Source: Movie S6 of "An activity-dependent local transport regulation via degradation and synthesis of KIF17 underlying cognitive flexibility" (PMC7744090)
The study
The authors use cultured mouse hippocampal neurons and mice to test how neuronal activity affects the amount and transport of KIF17 in dendrites, and whether the 3'UTR of its mRNA matters.

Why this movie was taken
It tests whether PAIP2A, known from earlier work as a negative regulator of translation, affects a reporter carrying the KIF17 3'UTR. Neurons express Kaede joined to that 3'UTR, without KIF17 coding sequence. Kaede was first converted from green to red with a 405-nm laser, so green signal arising later reports newly made Kaede. The grey signal shown is presumably the green channel. Left: control shRNA. Right: shRNA against PAIP2A. Both received NMDA (50 µM, 5 min). Coloured circles mark measured areas; red lines, seen in the last but not the first frame, trace the dendrites. Confocal imaging, about 64.9 min in total, one image every 1.5-3.5 min, starting 1-3 min after stimulation ended; no printed clock. Scale bar 10 µm (from the matching figure).

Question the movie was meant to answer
Does Kaede fluorescence in dendrites change over time after NMDA, where, and does it differ between control and PAIP2A-knockdown neurons?

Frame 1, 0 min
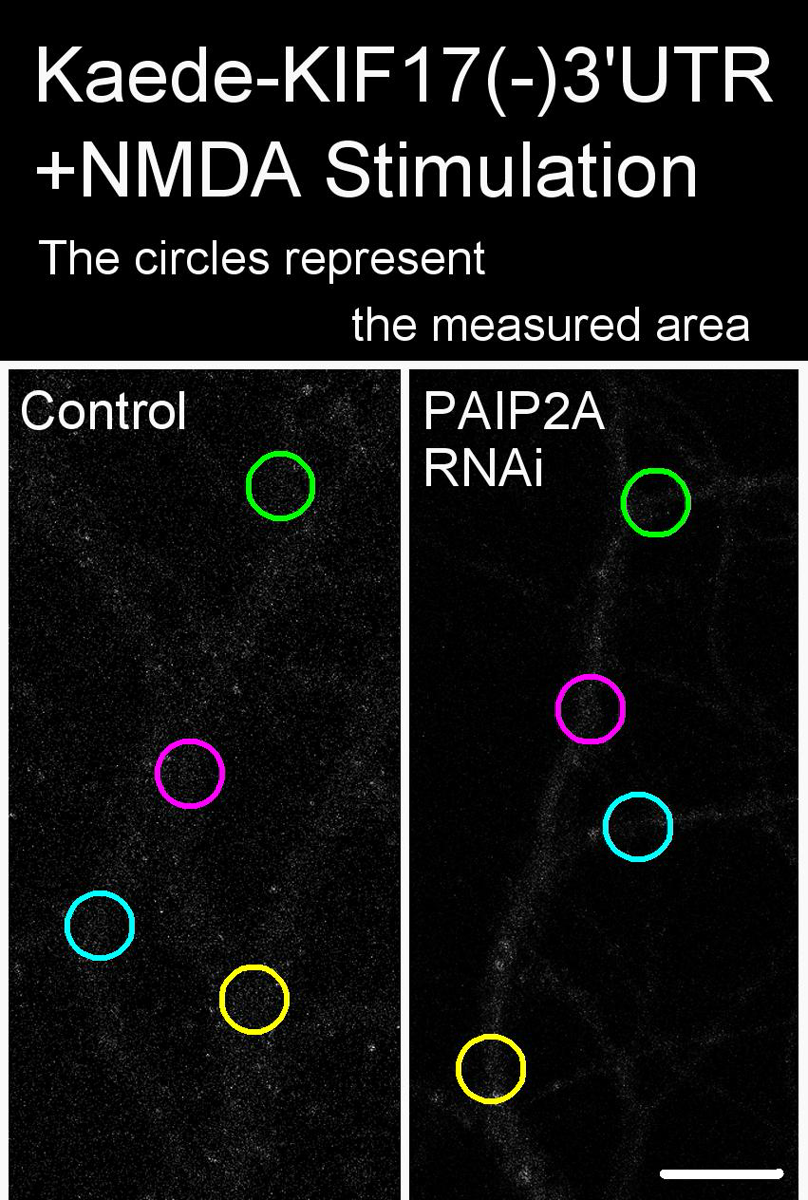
These dendrites carry a test of translational control: their ribosomes can translate a Kaede mRNA whose fate is set by the KIF17 3'UTR, with no motor protein made from it. In other work, poly(A)-binding protein on an mRNA's tail contacts the initiation complex at the cap and promotes ribosome loading, while PAIP2A binds that protein and weakens the link. Calcium entering through NMDA receptors can shift this balance; in other neurons, activity triggers PAIP2A breakdown by calpain. The experiment asks whether removing PAIP2A changes Kaede output after NMDA. Because existing Kaede was photoconverted, a later rise in green signal should report new protein, delayed by chromophore maturation. Kaede can also diffuse, so signal in a dendrite need not have been made there.

A few minutes after NMDA, both neurons hold little green Kaede. The control dendrites barely emerge from the noise as broad, faint bands, whereas the knockdown neuron shows a dim main dendrite with thin branches. That faint signal is probably mostly unconverted Kaede plus autofluorescence, perhaps with some early synthesis. The panels differ in background, so the clearer knockdown dendrite does not yet show greater translation; each neuron's change from this baseline matters.

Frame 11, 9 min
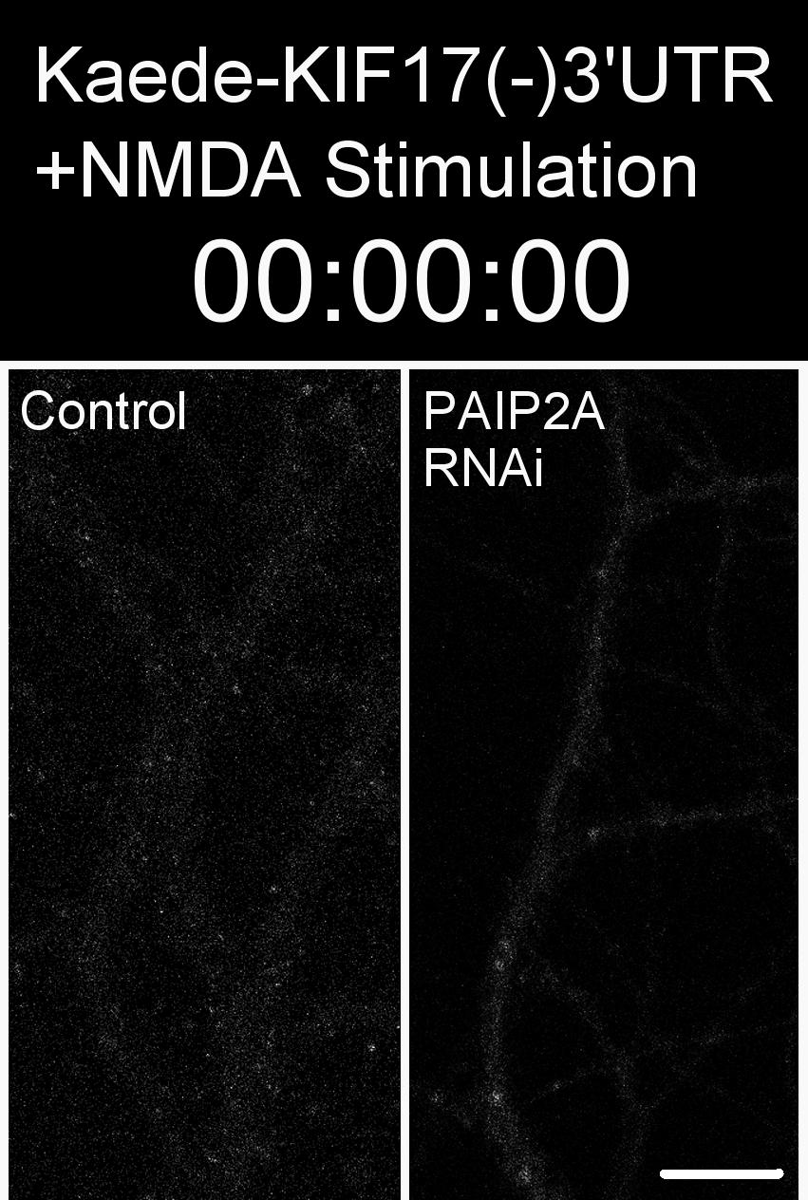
The neurons have not moved on from their starting state. The clock in the frame reads 00:00:00, so this is still the baseline just after NMDA, not nine minutes of response. The same faint specks persist in both neurons, and the slightly crisper knockdown dendrite cannot be counted as newly made Kaede.

Without the circles, the knockdown neuron's main shaft can be followed past its side branches, with a few brighter spots already along it. Those spots could be autofluorescent organelles such as lysosomes, or small pockets of unconverted Kaede; because they are present at baseline, they are not evidence of translation sites switched on by NMDA. The control dendrites remain broad and barely above noise. Any effect of PAIP2A loss on output from the KIF17 3'UTR reporter therefore remains untested.

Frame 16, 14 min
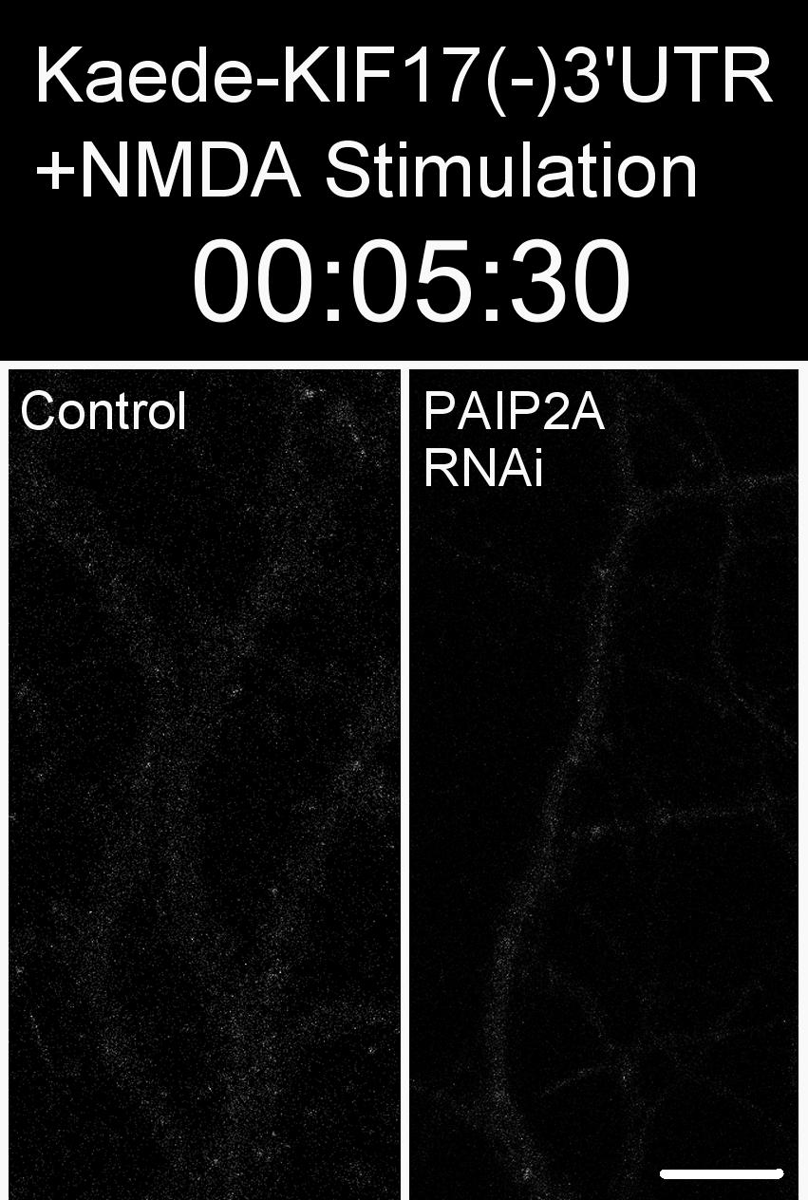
Five and a half minutes into the clocked recording, neither neuron has built up new green Kaede. That fits how slowly this reporter can respond. A ribosome needs only about a minute to make a protein of Kaede's size, but in general such proteins then take tens of minutes to fold and form their chromophore. Translation could therefore already have increased without being visible.

The control dendrites and their fork stand out better only because the space around them has darkened; above that background the shafts hold level. The PAIP2A-knockdown neuron loses about a quarter of its signal above background, and the bright spots along its lower shaft fade while one thin side branch becomes easier to follow. Bleaching of leftover green Kaede, a slow focal drift or both would explain this steady loss better than breakdown of the protein within minutes. The fading spots do not behave like sites accumulating Kaede, so knockdown alone has not produced a rapid, visible surge.

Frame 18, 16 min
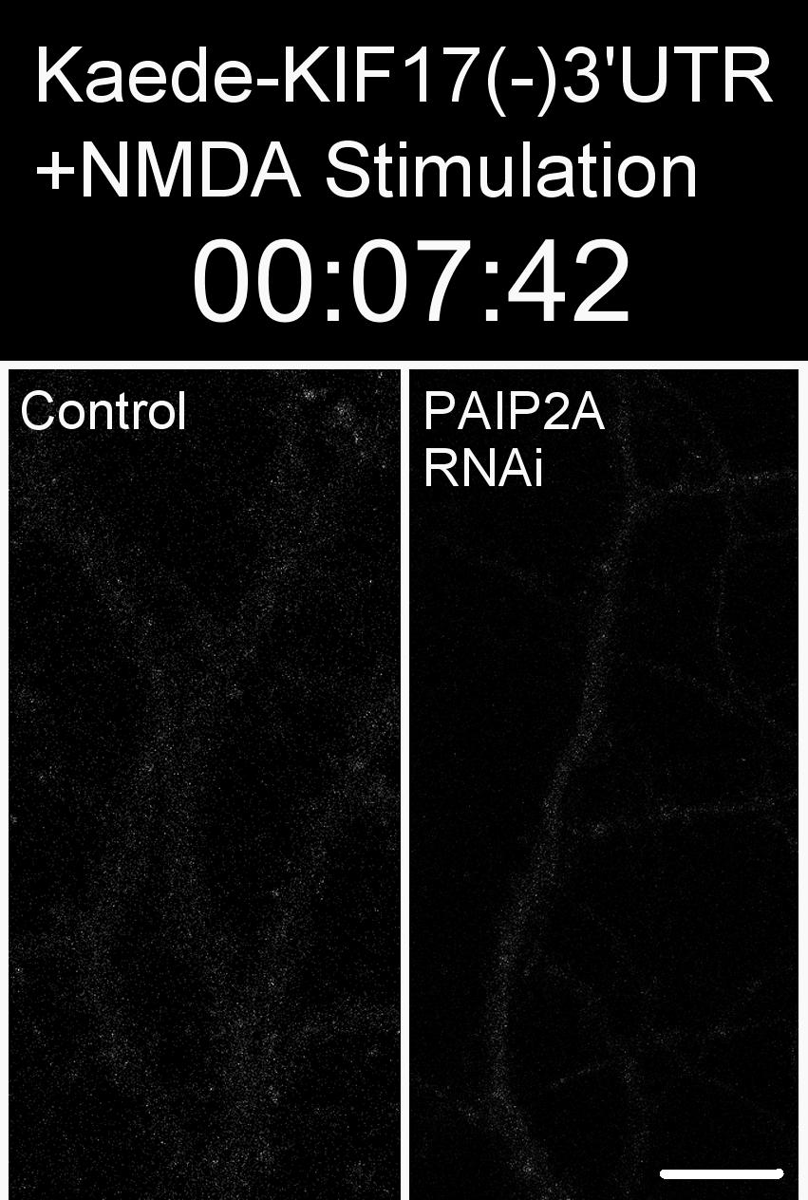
Neither neuron has built up visible new Kaede by 7 min 42 s on the clock. The control dendrites keep the same faint, grainy signal. In the PAIP2A-knockdown neuron, the main shaft loses another tenth, leaving it about a third below its start, and its thin side branches are no brighter.

The lack of a rise says a little about the starting pool. Kaede made before the 405-nm flash but not yet mature could not have been converted, and it would turn green now whatever NMDA did. If maturation takes tens of minutes, only part of that pool would have appeared by now, so it may be small, still maturing, or offset by bleaching and diffusion.

The small speckled patch near the far end of one control dendrite looks slightly clearer, but it was already there and the change is close to the noise. It is as likely to be autofluorescent material as a site of synthesis. So far, losing PAIP2A has not visibly raised the reporter's output.

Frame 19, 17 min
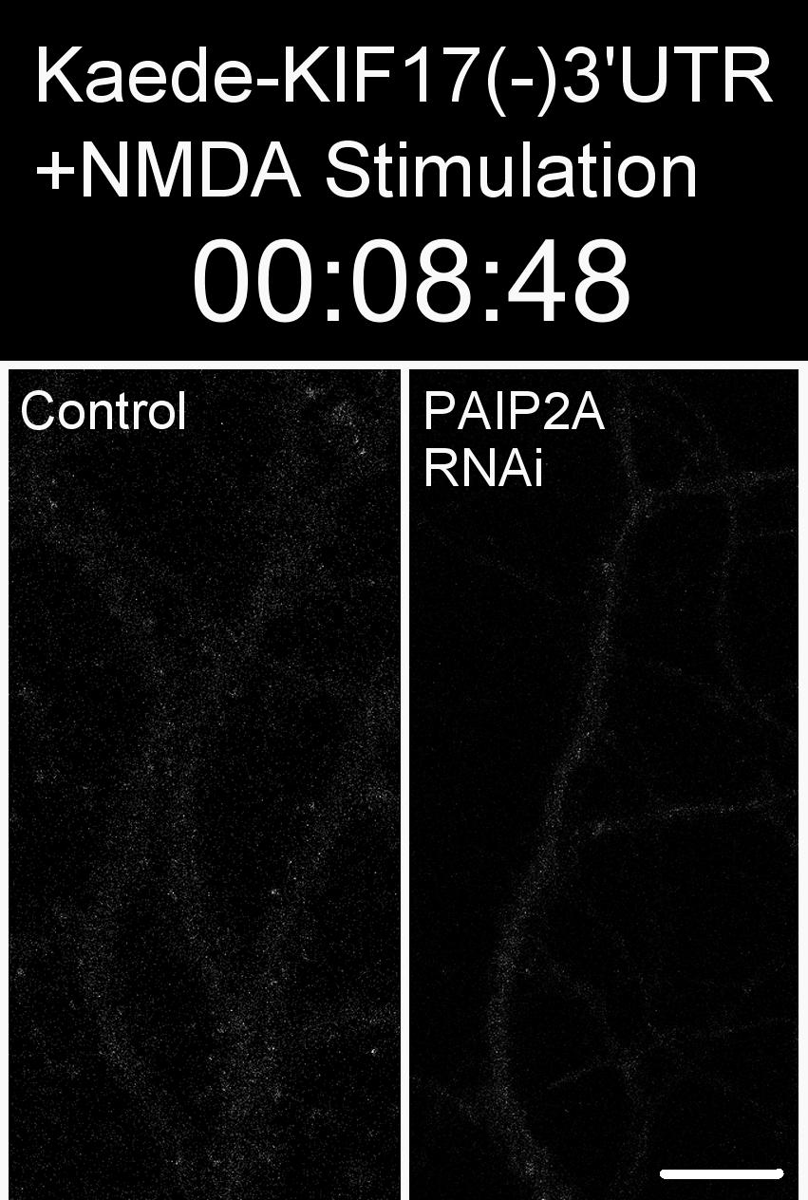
Neither neuron has gained clear green Kaede by 8 min 48 s on the clock: the control stays close to its starting level, and the PAIP2A-knockdown neuron is still about a quarter below its own. Only 66 seconds have passed since the last image, so protein whose synthesis began in this interval would barely be finished and almost certainly not yet fluorescent. The slightly crisper stretches of the knockdown neuron's upper shaft and one side branch are within the frame-to-frame flicker.

The small bright spot on that shaft, just below its branch point, has stayed in place, as has the speckled patch at the far end of the control dendrite. Kaede forms tetramers, but if they are freely soluble they should still spread several micrometres or more along a dendrite in a minute. Spots that stay this compact are therefore more likely bound or enclosed material, such as autofluorescent organelles, or a locally thicker piece of dendrite, although continuous local supply cannot be excluded. Neither spot is clearly growing, and no gain from losing PAIP2A is visible yet.

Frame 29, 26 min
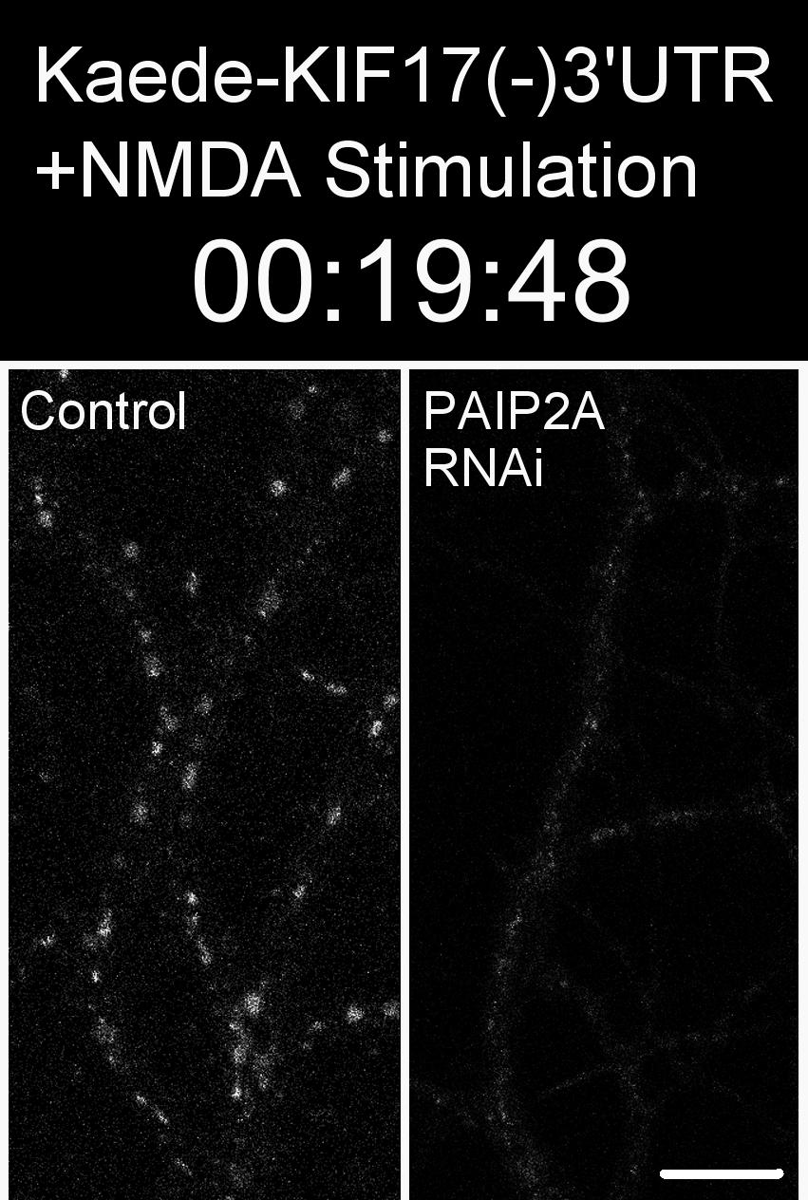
The control neuron's Kaede first brightens along its dendrites and then gathers into spots. At 9:54 on the clock, just 66 seconds after the last faint image, continuous bright threads run through every branch and a thin crossing process appears. By 11:00-12:06 these threads, about 1 µm wide, break into spots separated by dim stretches, and most spots then hold their places to 19:48.

Signal along the dendrites rises by about half at the first step and by about 70% at 11:00, then slips back slightly as the spots form. Gathering alone would not make the first rise: the faint band beside the threads keeps its level at 9:54 and dims only as the spots condense. New Kaede could supply the gain, but so sudden a change is fast for maturing protein, and a small focal shift could add to it, although a hazy patch beside one dendrite does not sharpen. The condensation itself could be beading, which strong NMDA exposure causes in other neurons (PMC12502544), or clumping of Kaede.

The PAIP2A-knockdown dendrites make no such step. Fine, dim spots become more distinct along the shaft, but the whole ends below its starting level, opposite to what simply removing a translational brake would predict.

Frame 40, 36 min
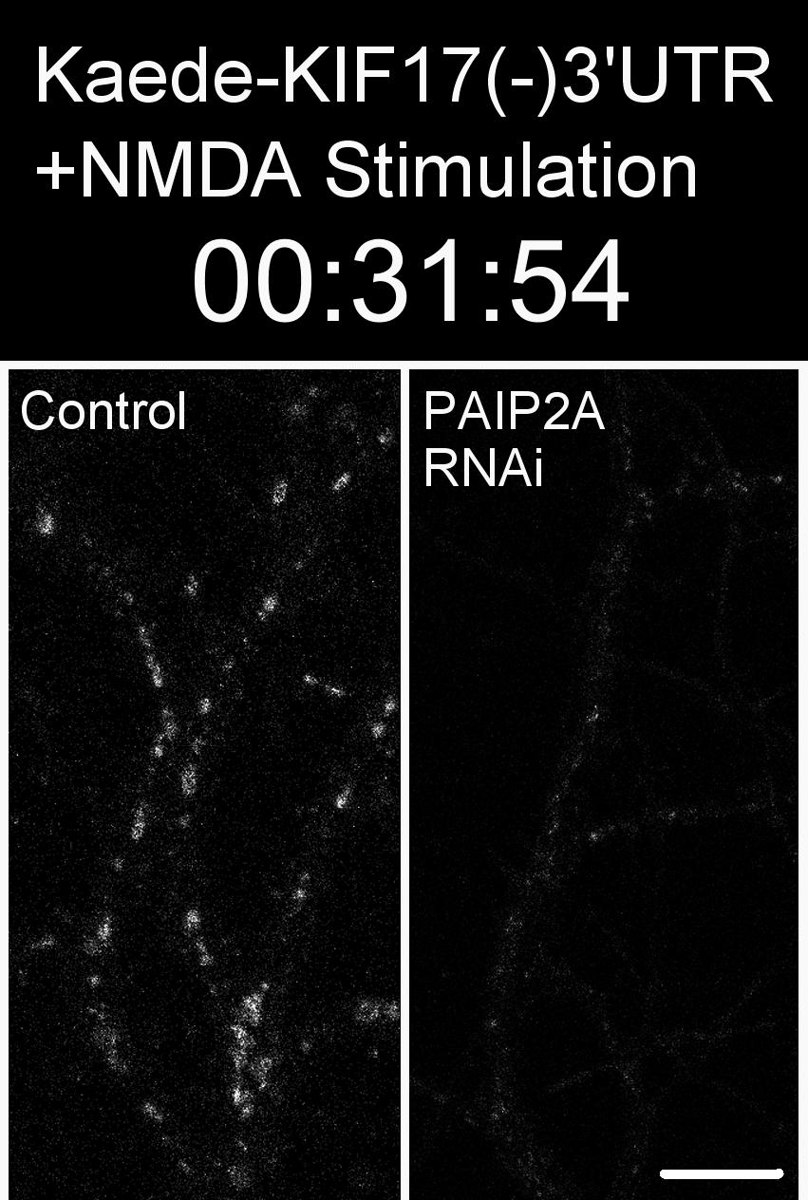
The control neuron keeps its Kaede in discrete spots but rearranges some of them. Between 19:48 and 26:24 on the clock, two spots at the outer end of one dendrite become one, a neighbouring spot fades, and several round spots farther along the same dendrite stretch into an almost continuous row. Total signal along the dendrites gains only about a tenth by 31:54, but the cluster where branches converge brightens by roughly a third. About four spots in five keep their places.

Rounded spots lengthening along the shaft fit swellings that are partly relaxing, or clumps of Kaede shifting and merging. A gain at the convergence beside local losses could be transport or synthesis there; a focal shift could contribute.

The PAIP2A-knockdown shaft falls to about half its 19:48 signal by 28:36-29:42 and regains less than half of the loss by 31:54, too fast for protein turnover and more likely focus drift. It ends dimmer than before, even though Kaede made soon after NMDA should by now be maturing. Losing PAIP2A has therefore not visibly raised reporter output in this neuron.

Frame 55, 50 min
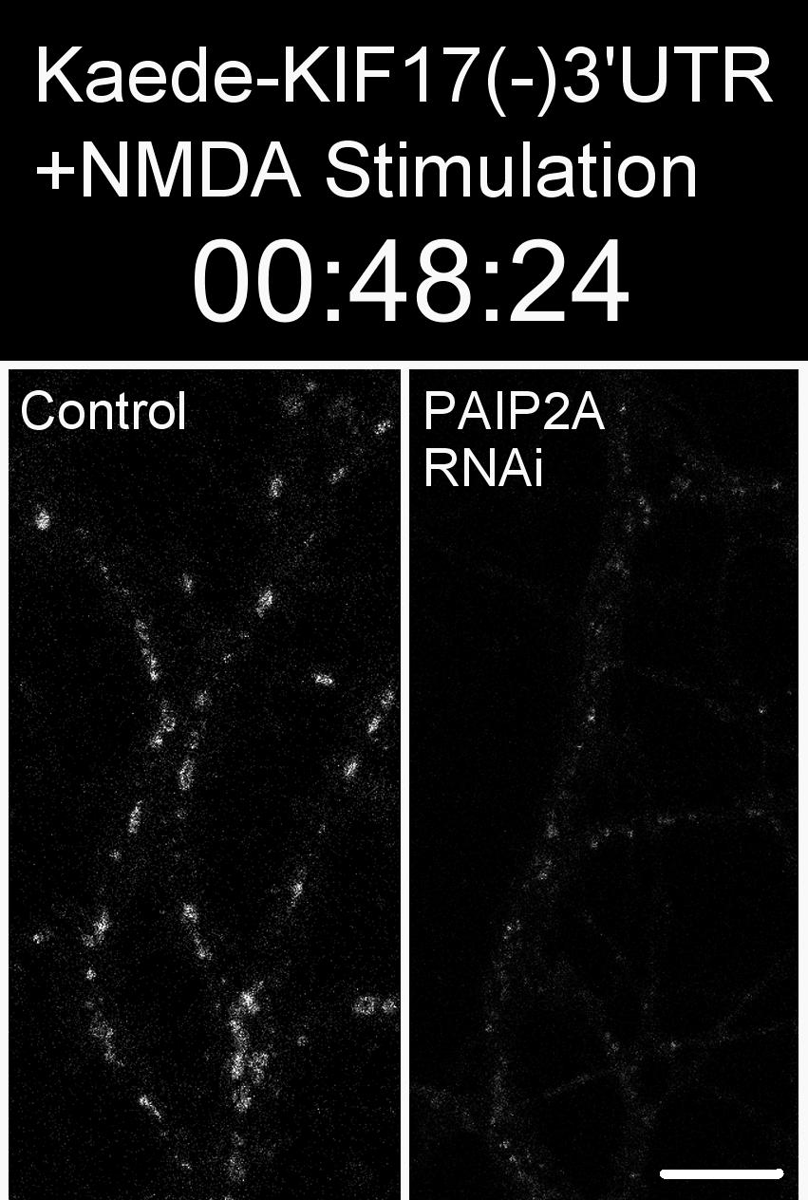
The control neuron holds its Kaede in the same chain of spots, so the pattern set up by 12:06 on the clock is still there more than half an hour later. Neither the total signal along its dendrites nor the dense cluster where branches converge gains further. One elongated spot on a side process becomes compact, while another near the upper end of a dendrite dims. The pattern has not smoothed out, as relaxing swellings would. Lasting swellings would explain this, as would Kaede that is clumped, bound or locally resupplied; sustained synthesis should make the spots grow unless loss balances it.

The PAIP2A-knockdown neuron brightens by about half in a single 66-second step at 33:00, when the shaft, side branches and crossing processes all become clearer together. That is a return of focus rather than new protein, and the signal then declines steadily to 48:24. Fine spots are clear along the shaft and one side branch from 33:00, and about four in five keep their places from there to 42:54, so they are real local features, perhaps small Kaede deposits or autofluorescent organelles. The shaft never exceeds its starting level and its spots remain much dimmer than the control's, with no strong release of translation.

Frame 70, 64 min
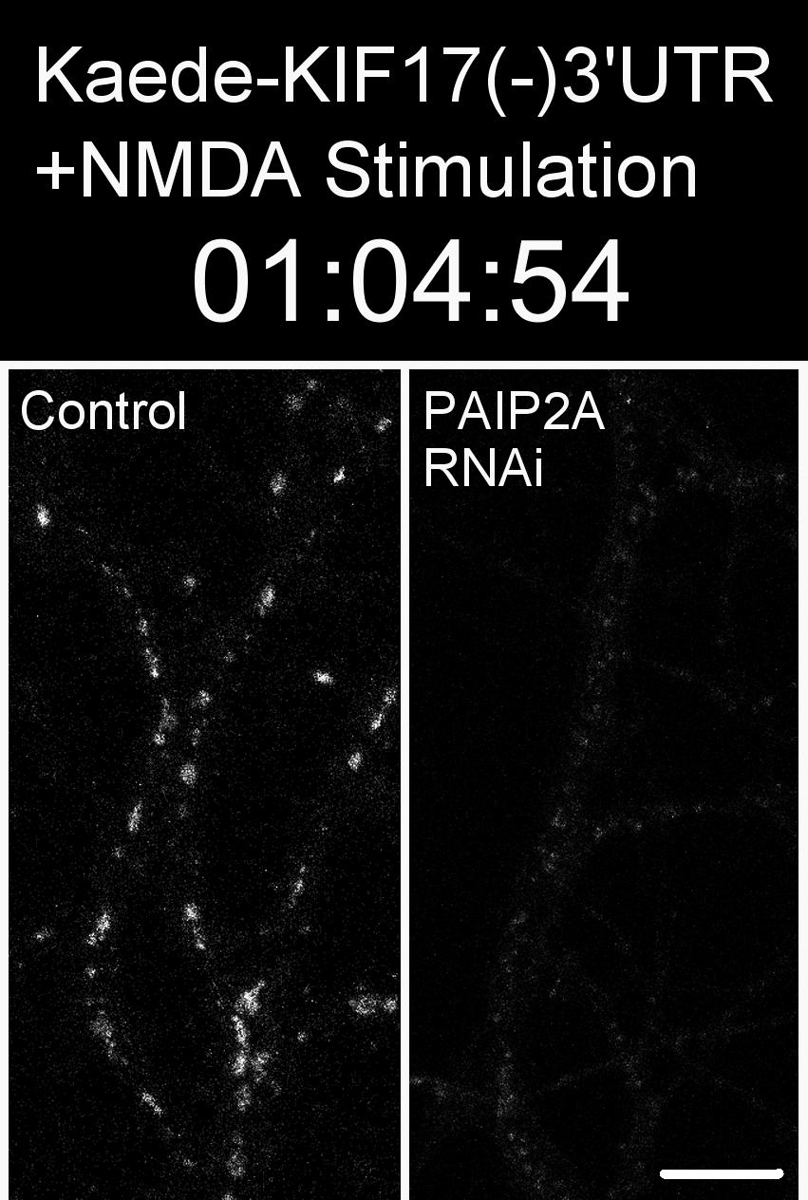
The control neuron ends the hour with its Kaede still held in separate spots, and no further general rise. One spot near the upper end of a dendrite, loose and dim at 48:24, is compact and several times brighter by 52:48 and stays so, apart from a brief dip, to 1:04:54, while its neighbours hold roughly level. That fits local gathering of Kaede or a spot moving into focus, though synthesis there could contribute. More than four in five spots keep the same places through this stretch.

In the PAIP2A-knockdown neuron, shaft signal slips by nearly a fifth, and the fine spots lose contrast mostly after 1:01:36. They had kept their places until then, so this late fading suggests a focal shift or bleaching rather than breakdown, and does not show whether they contain new Kaede.

Activity could already be unable to raise translation further without PAIP2A, but high ongoing synthesis should still have refilled the green pool, and it did not visibly do so. The converted Kaede would help decide in the control: if it gathers at the same spots, redistribution contributes.

